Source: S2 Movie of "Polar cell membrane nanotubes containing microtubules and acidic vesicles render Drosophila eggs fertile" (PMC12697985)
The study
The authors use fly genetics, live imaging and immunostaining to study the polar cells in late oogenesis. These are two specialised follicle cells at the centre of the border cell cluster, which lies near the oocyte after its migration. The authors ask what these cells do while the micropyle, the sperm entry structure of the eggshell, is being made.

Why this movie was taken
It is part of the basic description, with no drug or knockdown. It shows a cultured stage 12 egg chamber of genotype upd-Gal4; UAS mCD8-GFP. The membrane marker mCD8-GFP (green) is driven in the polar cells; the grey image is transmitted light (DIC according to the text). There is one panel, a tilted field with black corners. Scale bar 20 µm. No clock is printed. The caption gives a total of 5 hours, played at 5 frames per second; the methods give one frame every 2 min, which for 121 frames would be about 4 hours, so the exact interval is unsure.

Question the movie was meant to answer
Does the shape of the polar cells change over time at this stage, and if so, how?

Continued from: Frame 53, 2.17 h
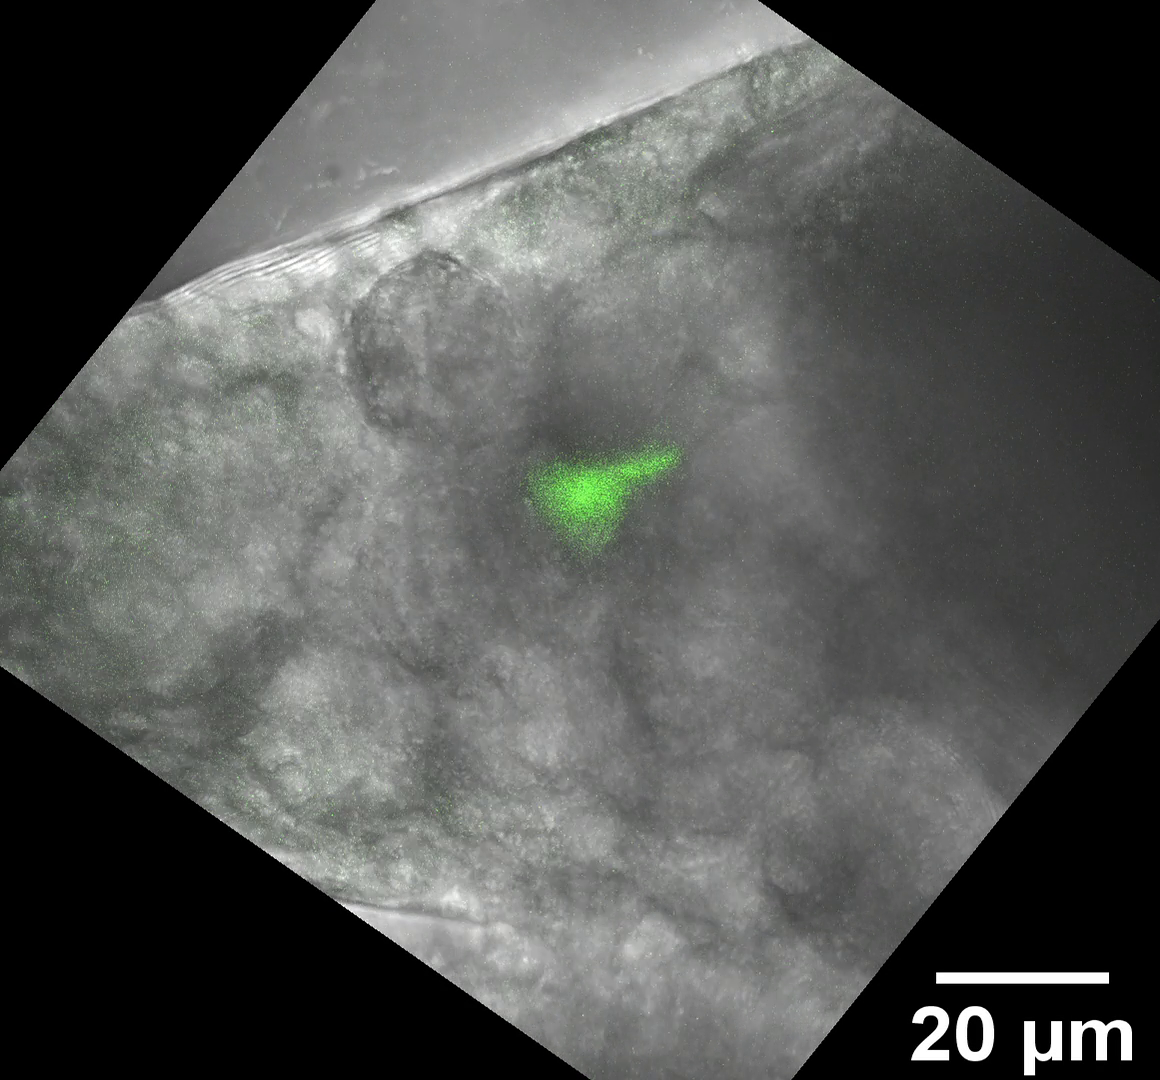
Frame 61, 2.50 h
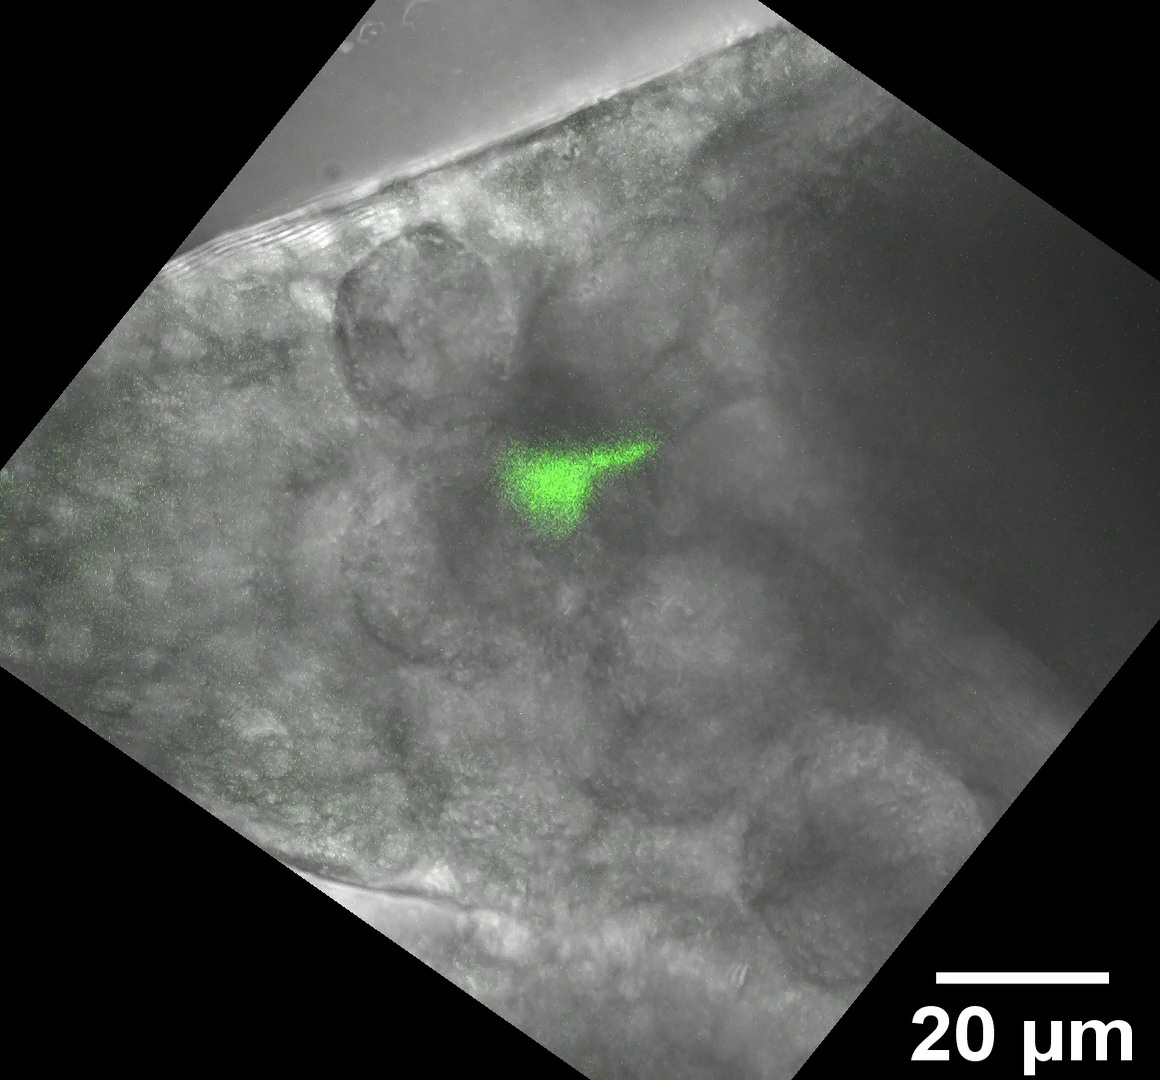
The polar cells' finger becomes more slender, set off from the body by a sharper notch. Body plus finger spans about 19 µm against 18 µm, because the back of the body drifts away from the tip side faster than the finger's end follows. The gain is small but builds gradually, and the mCD8-GFP signal does not dim. That makes slight stretching or remodelling at the finger's base more plausible than before, not active tip advance. The finger has also swung several degrees away from the nearby surface, so rotation could contribute. A very faint thread beyond the finger still heads off toward the surface cells, well away from the finger's own axis.

The body moves about 4 µm, while the large nurse cell profile and chamber edges shift in broadly similar directions. Most of this is probably passive, but the pair also shifts about 2 µm relative to that profile.

Other rounded profiles, probably nurse cell remnants, sharpen around the pair and beside the presumed oocyte, most likely through changing depth. One lies just beyond the finger's tip, so the finger probably has remnants between it and the oocyte in this plane; contact is not shown.

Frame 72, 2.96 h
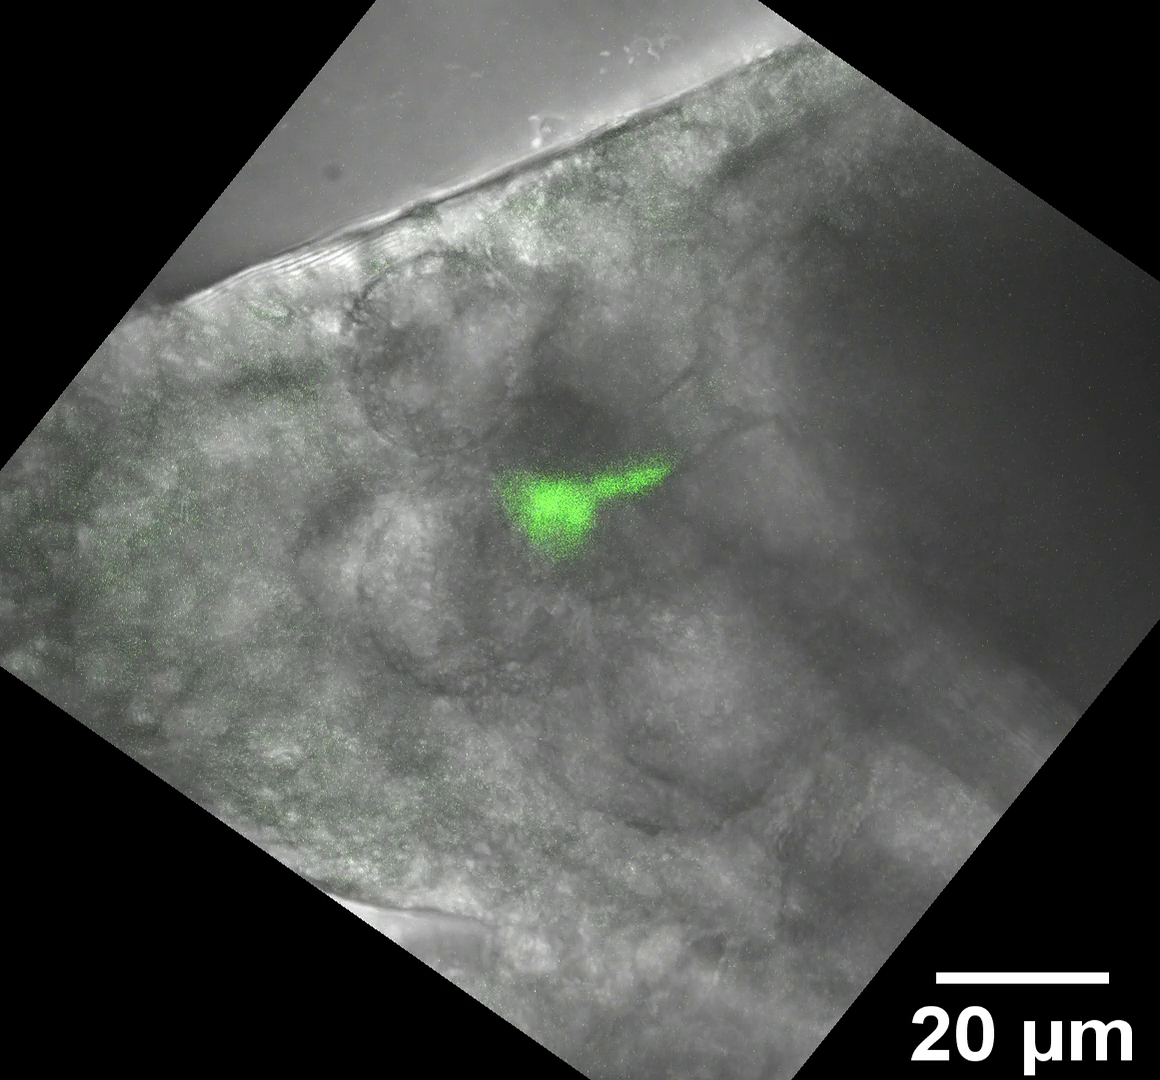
The polar cells lengthen their finger from its base. The finger gains about 2 µm, while body plus finger rises only from about 19 to 20 µm, mostly after 2.75 h; since 2.08 h the pair has gained roughly 3 µm. The finger's tip keeps the same distance, about 11 µm, from a junction between rounded profiles on its oocyte side, while the body lags behind moving tissue. The extra length therefore appears between a tip that is held in place and a receding body, rather than by tip advance. Such a held tip fits stretching, though active remodelling at the base would look the same and tilt could contribute. The mCD8-GFP-labelled finger becomes more even in width as the body's lower part dims, compatible with cell volume moving into the finger or a new section.

The thin thread becomes clearer again late in the interval. It leaves near the finger's tip at about 40° to its axis, so it lies outside the path of the finger.

The pair shifts about 3 µm away from the nearby surface with the surrounding tissue, which is mainly transport. The finger ends close to a curved border between rounded profiles, supporting a route between nurse cell remnants, where stretch follicle cells are known to lie by stage 12 (PMC8228772).

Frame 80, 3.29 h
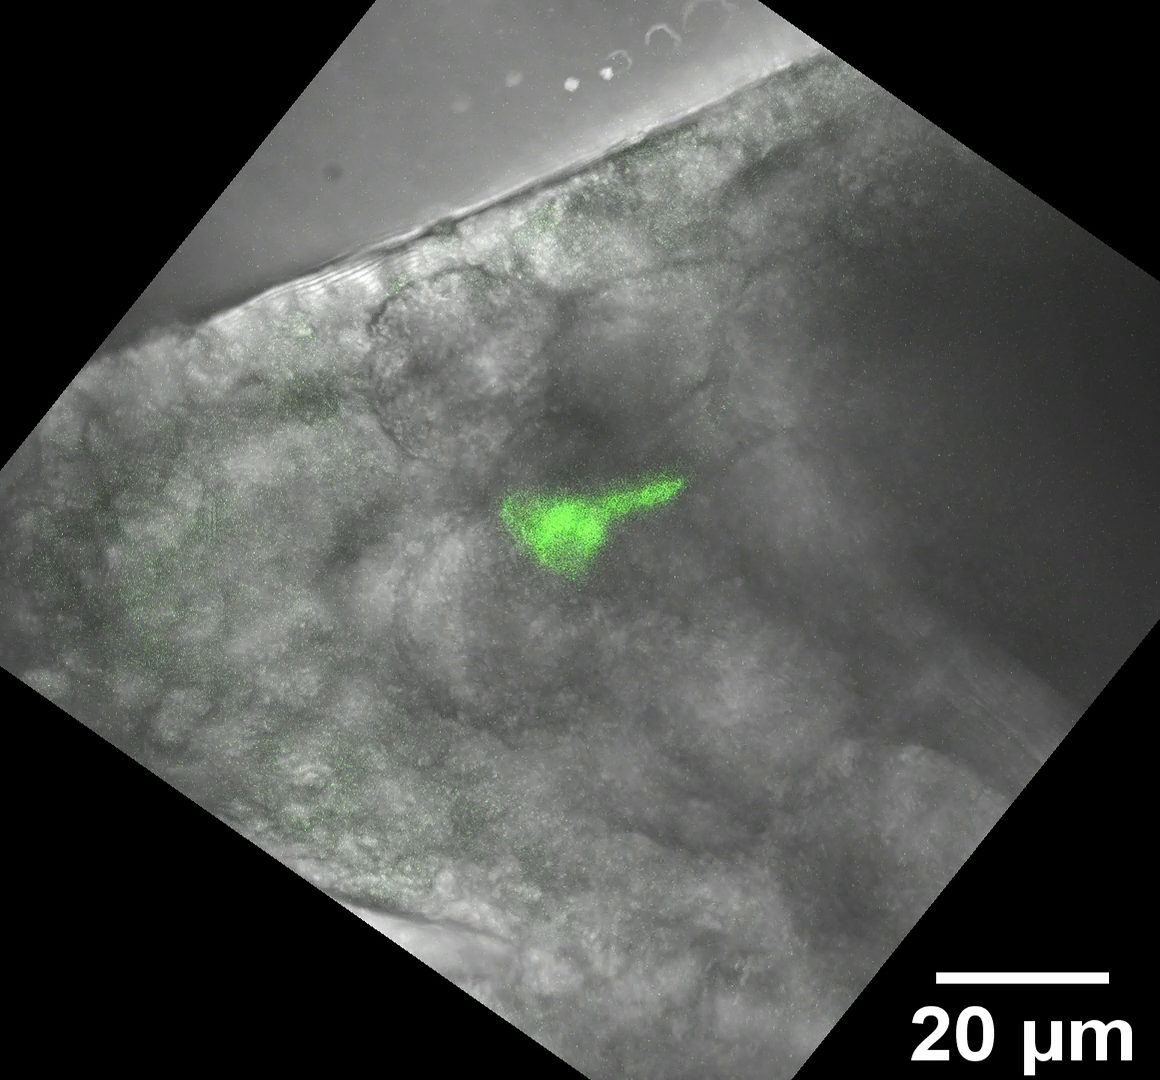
The polar cells keep their finger, and the small gain in total span now comes from the back of the body. Body plus finger stays near 20 µm until about 3.17 h, then reaches about 21–22 µm by 3.25 h as the rear corner opposite the finger becomes more pointed and more strongly labelled by mCD8-GFP. The finger itself gains half a micrometre at most, though its end looks thinner. Total span is therefore a poor measure of outgrowth here. The rear point could be membrane drawn out between neighbours, or a part of the pair coming into focus.

The thin thread is faintly visible through most of the interval, reaching about 11 µm from the finger's tip toward the surface cells, and weakens at the end. It keeps its steep angle to the finger, so it is not simply the next stretch of the finger's path.

The finger's tip shifts about 2–3 µm with the nurse cell profile, the nearby surface and the junction ahead of it, so its displacement is passive and it stays in place among its neighbours. The nurse cell profile's rim becomes more irregular and its interior more granular, while rounded profiles on the pair's other side blur. This is compatible with nurse cell breakdown, but a changed depth explains both.

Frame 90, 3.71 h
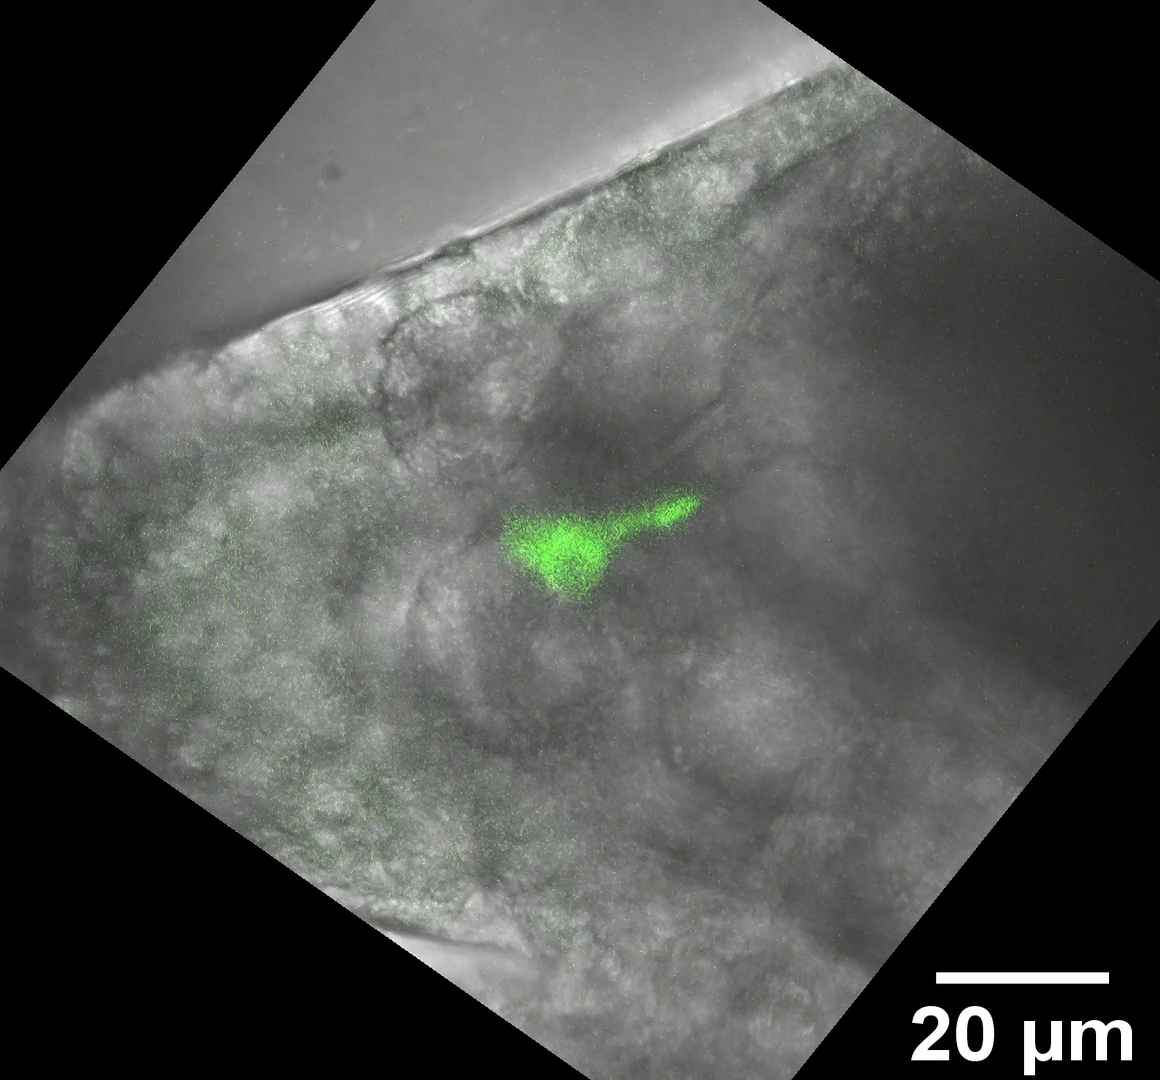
The polar cells lengthen again, and this time the finger itself accounts for it, by growing longer between its tip and a lagging body. Body plus finger goes from about 21–22 to 23 µm, and the finger gains about 1.5 µm. The tip moves oocyte-ward by about 2 µm, but the tissue ahead of it, the nearby surface and the large nurse cell profile move almost equally, so the tip makes no headway among its neighbours. The body, by contrast, hardly moves in that direction and falls behind the tissue. With about 17 µm at 2.08 h, the cumulative gain is now hard to dismiss as scatter, although tilt could still contribute.

The finger also becomes uneven: its shaft narrows from about 3 to little more than 2 µm, while its end stays thicker, like a small club. A thinning shaft between a held tip and a lagging body fits stretching, though volume shifting toward the tip could give the same form. Neurites are known to lengthen in this way: in the zebrafish olfactory placode, cell bodies move away from anchored axon tips (PMC5561127). What would hold the tip here is not visible. The thin thread fades to the limit of detection.

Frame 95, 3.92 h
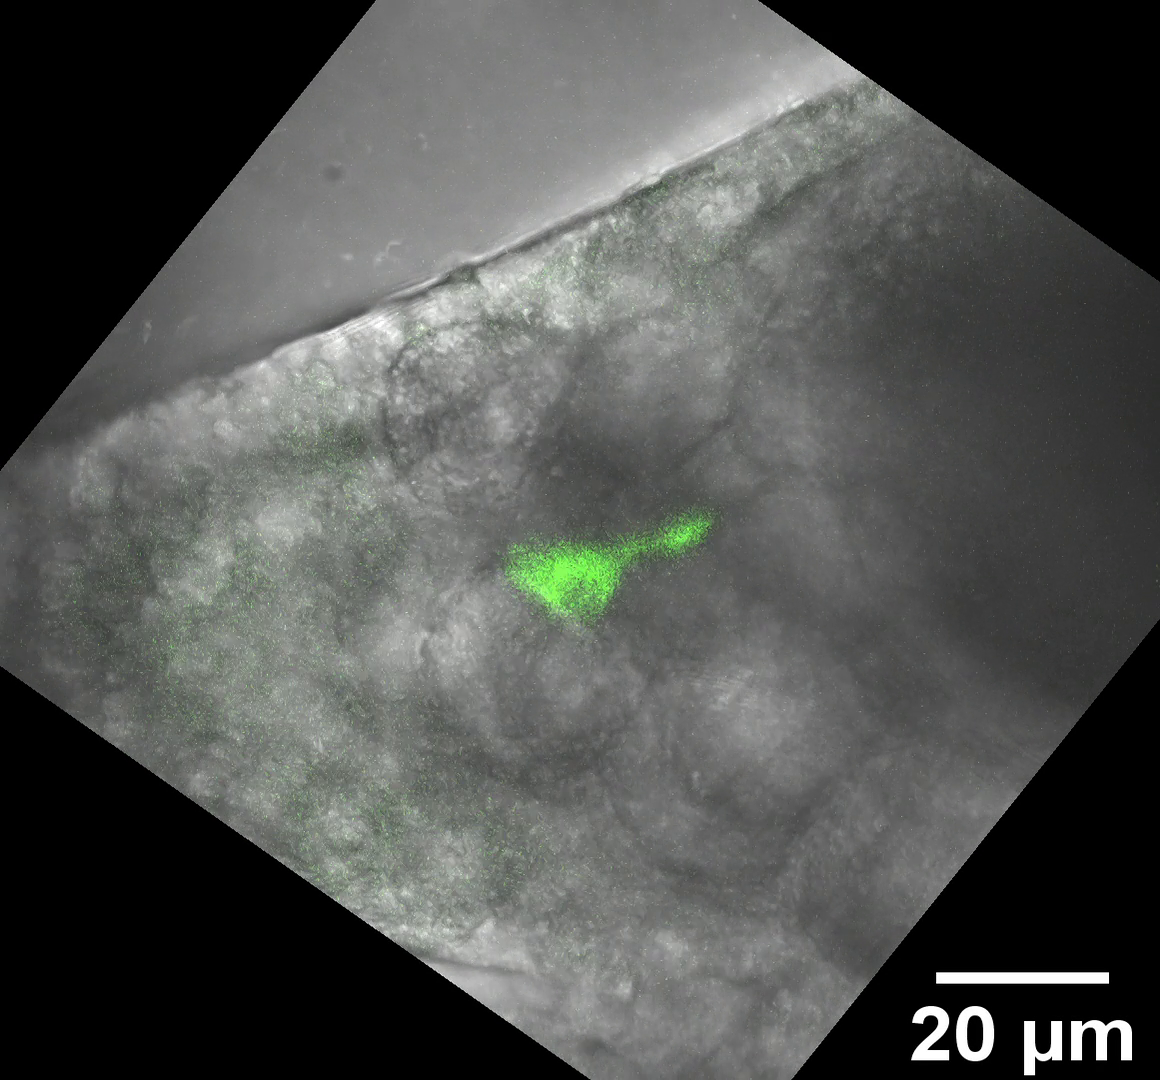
The polar cells lengthen a little more as the whole chamber drifts. Body plus finger goes from about 23 to 24 µm as the rear corner lags, so the small-step trend continues. Most of this gain, just under 1 µm, lies in the finger. Its shaft thins further to about 2 µm while the thicker, mCD8-GFP-rich end persists, making the club a lasting form rather than a one-frame effect. The tip, the junction ahead of it, the surface and the large nurse cell profile all move about 3 µm the same way, so the tip again keeps its place among its neighbours.

Over the movie so far, the pair goes from a compact body with a taper to a body with a long finger, mostly after 2 h. Since then the added length has appeared behind a tip that has hardly moved relative to the tissue ahead. The early thread is therefore unlikely to be the finger's precursor: it lay beyond this tip and at a steep angle to it. A thinning shaft with a fixed end would suit a template for a narrow micropyle channel, but eggshell and oocyte contact are not visible here.

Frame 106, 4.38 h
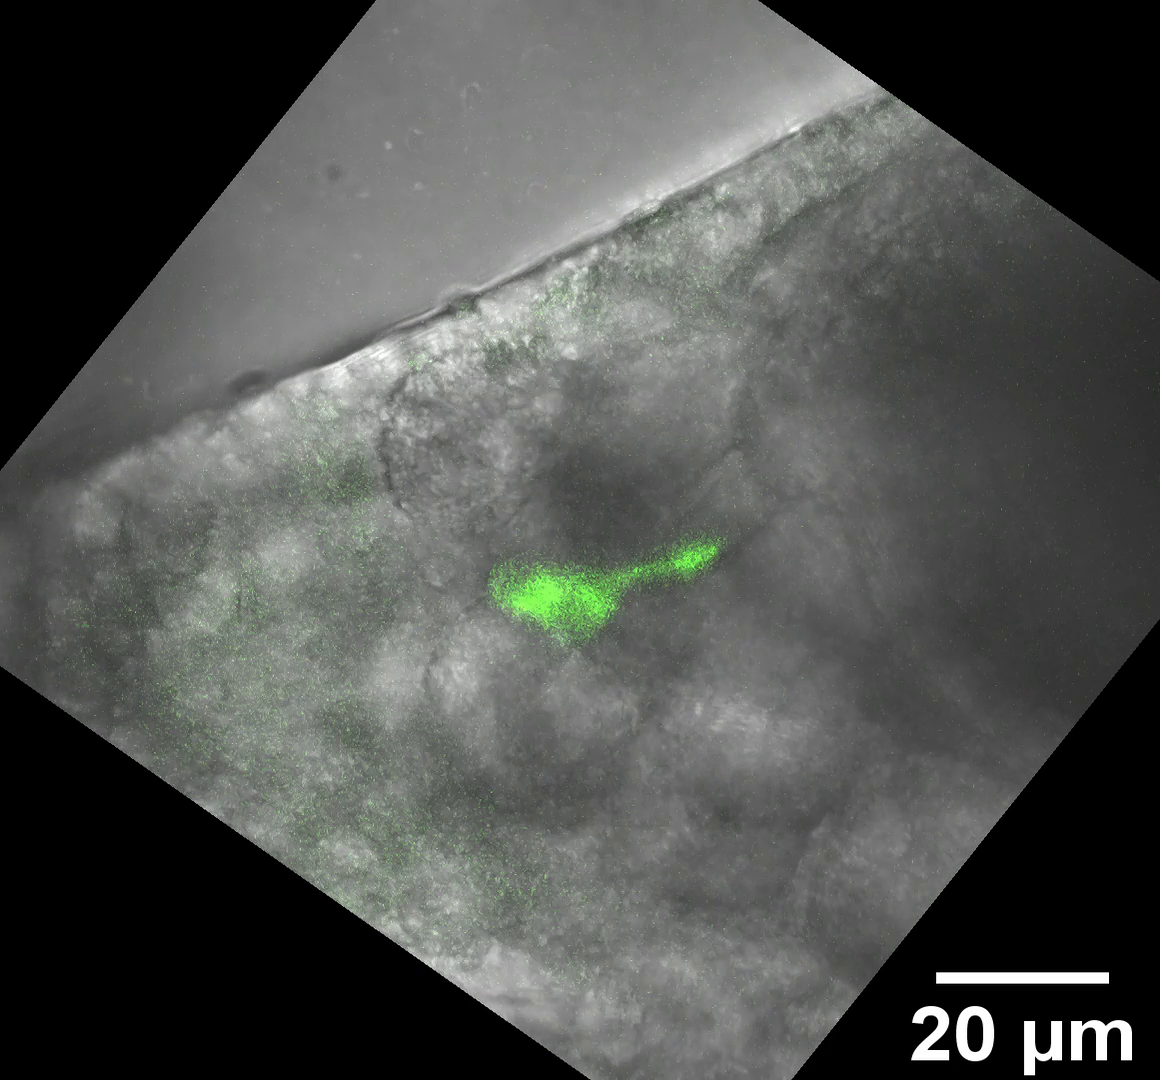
The polar cells stretch further, and the lengthening comes from the body's side. Body plus finger goes from about 24–25 to 27 µm: the rear of the body draws back about 2 µm in small steps, while the tip moves about 1 µm oocyte-ward together with the tissue just ahead of it. The finger gains roughly 1.5–2 µm on a thin shaft and keeps its mCD8-GFP-rich end. The body becomes longer and flatter as its lower part dims, so cell shape and a shifted section may both contribute.

The pair, surface and large nurse cell profile shift about 2–3 µm together away from the surface side. Along the finger's axis they differ: the nurse cell profile creeps slightly oocyte-ward while the rear of the pair goes the other way. The body is therefore not simply carried by that remnant. The tip stays in place among its neighbours and the body recedes, so elongation by body retreat from a held tip is a strong candidate. Whether the body pulls itself back, is squeezed back by nearby tissue or changes shape on its own is not shown, and active growth at the finger's base remains possible.

